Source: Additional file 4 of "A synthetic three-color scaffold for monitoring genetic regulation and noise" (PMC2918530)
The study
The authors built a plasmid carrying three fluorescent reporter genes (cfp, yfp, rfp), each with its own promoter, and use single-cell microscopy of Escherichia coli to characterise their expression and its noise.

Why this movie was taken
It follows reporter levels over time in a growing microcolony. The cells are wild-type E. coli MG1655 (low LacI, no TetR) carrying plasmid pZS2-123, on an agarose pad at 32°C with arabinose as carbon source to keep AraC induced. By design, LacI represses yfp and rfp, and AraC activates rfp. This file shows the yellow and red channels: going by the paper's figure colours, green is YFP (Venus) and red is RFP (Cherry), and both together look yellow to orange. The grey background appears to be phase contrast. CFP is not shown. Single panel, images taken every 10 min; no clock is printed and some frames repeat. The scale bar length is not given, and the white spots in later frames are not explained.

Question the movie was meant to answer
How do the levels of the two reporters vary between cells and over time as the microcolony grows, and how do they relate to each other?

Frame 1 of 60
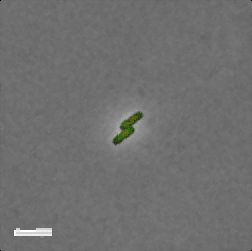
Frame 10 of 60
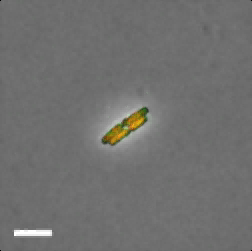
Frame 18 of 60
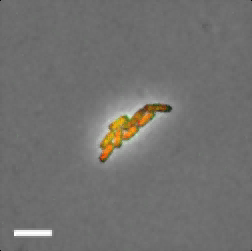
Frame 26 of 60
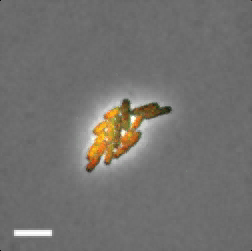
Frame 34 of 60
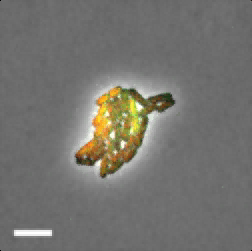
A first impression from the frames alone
Several lineages seem to run the same loop: YFP rises first, RFP follows, YFP falls first, RFP fades last. Seen: founders start YFP-leaning (frames 1-4) and become RFP-rich (frames 9-18). The surging pair goes from YFP-dominated (31-34) to strong in both (38) to RFP-rich (42-46). Fading lineages pass through a dim RFP-leaning state before a darker YFP-leaning one: dim branch about frames 18-29 then 41 onward, bridging cell about 24-39 then 41 onward, flat upper-tip cell 38-46 then 48 onward. Established: LacI represses both genes by design, and Cherry-type proteins generally mature more slowly than Venus. Inference: a shared LacI fluctuation seen through a fast and a slow reporter would trace a loop, so much of the YFP-to-RFP imbalance read as promoter-specific noise could be one regulator with a time delay. Snapshot noise analysis would then overstate independent variation. The last YFP-leaning dim state could partly be autofluorescence.

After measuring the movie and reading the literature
The red reporter lags yellow by roughly 20 minutes
In the one bacterial colony filmed, yellow reporter changes tend to come first and red ones follow roughly 20 minutes later; the paper's own five-colony correlation graph leans the same way, although its text calls the two simultaneous.

The yellow and red reporters in this colony share a repressor, LacI, and the paper treats them as rising and falling together. The first reader thought yellow moves first. That holds as a bias in the one colony available, but the cause is untested: no fluorophore swap exists, and a partial check against CFP went against the simplest cause.

The two supplementary movies show one colony, so YFP, RFP and CFP can all be recovered. I followed pixels backward by optical flow. Past yellow predicts present red better than the reverse in about 39 of 40 frames at 20 minutes and 36 of 36 at 60. Two independent YFP renderings show almost no such asymmetry, artificial delays are recovered, and a 20-minute delay fits best. The sign holds in three time windows and in unsaturated points. About 125 of 158 tracked patches circle yellow-first, but patches are smaller than cells and share ancestors, so the count and my bootstrap interval overstate independence. Of four named lineages, three turn yellow-first; only the surging pair shows a clear short lead, and the dim branch makes no net loop.

Several measurements go against the first reading. The detrended correlation still peaks at zero lag, with skewed flanks. The founders' change looks like a colony-wide start-up, red rising more than fourfold with CFP flat. The final dim green state also appears in dim points that are not changing, suggesting a baseline offset. Correcting the delay removes only about 15% of the red variance unexplained by yellow, so most of the imbalance is not delay, although measurement noise is included.

Slow Cherry maturation on a shared LacI signal remains the best explanation, by inference. The authors assumed 15 minutes for both proteins and warned of a mismatch; a later E. coli study measured about 69 minutes for mCherry. But red does not trail CFP here as a pure delay predicts, so slow CFP or an rfp-promoter lag could contribute.

The source paper already plots the lean. Its text reports a zero-lag peak and instantaneous co-regulation, yet Fig. 4B, from five colonies, has a flat top reaching about -40 minutes and is skewed left. By the convention implied in the text, yellow leads; I read this by eye and error bars are wide. Unequal maturation giving lagged readouts is ordinary, and later work advises matching reporters. What is left as new is the direct lineage measurement and the mismatch between figure and text. LacI co-regulation itself is untouched, since it rests on deletion controls.

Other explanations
1. Lag specific to the rfp promoter (AraC/LacI hybrid, operator affinity). For: RFP does not trail CFP as maturation alone predicts. Against: no direct evidence; Fig. 4C/D leans the other way. Untested without a swap. 0.25 as main cause.
2. Start-up transient (LB culture to arabinose medium to pad; AraC induction). For: RFP rises colony-wide in frames 1-19 with CFP flat. Probably explains much of the founder change, together with maturation, 0.7 for the founders. It cannot explain frames 20-60, where frame means were removed and the lag persists in all three windows.
3. Autofluorescence, halo or non-zero YFP baseline making dim cells look green. For: low R/Y in dim stationary points and the negative intercept. Against: dim falling points have higher R/Y (0.97 vs 0.72), so loop phase adds something. Likely main cause of the final dim green state, 0.75; static, so it creates no lag. No plasmid-free control.
4. Tracking, saturation or video artefact as cause of the lag. Against: YFP-copy control near zero, imposed lags recovered, unsaturated points agree, same lean in the authors' data. 0.05.
5. Photobleaching. Against: median YFP is steady after about frame 25. 0.02.

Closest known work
Nearest: PMC2918530 (source, opened): plots the same left-skewed curve over 5 colonies but describes it as zero lag. Left as new: the direct lineage measurement with controls in one colony, the small share of ratio variance the delay removes, and the mismatch between figure and text.
PMC3796512 (opened in part): mCherry about 69 min on average (45-114), sigmoidal, in E. coli; GFPmut3 about 5 min. Supplies the mechanism; no two-reporter lineage lag in the passages read.
PMC12707818 (opened in part): LacI co-regulated reporters on a pSC101 plasmid; advises similar maturation times. Same concern, matched Venus/SCFP3A instead.
PMC7224485 (abstract only): maturation as a filter of extrinsic noise in mammalian cells.
PMC5765880 and PMC2829635, recalled leads, are not in the open collection and were not tested.

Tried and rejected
Shifted correlation peak: the detrended maximum stays at zero lag. Delay as source of most ratio noise: about 15% of residual variance at best. Two-step filter: no better than one-step. Pure Cherry delay tested against CFP: prediction failed. Founders as a LacI loop: start-up transient likelier. Dim branch as a loop: none, and early track off the cell. Final dim green state as loop phase only: seen in stationary dim points. Scripted digitising of Fig. 4: file not in sandbox, read by eye. Searches for an identical two-reporter lag: none found.

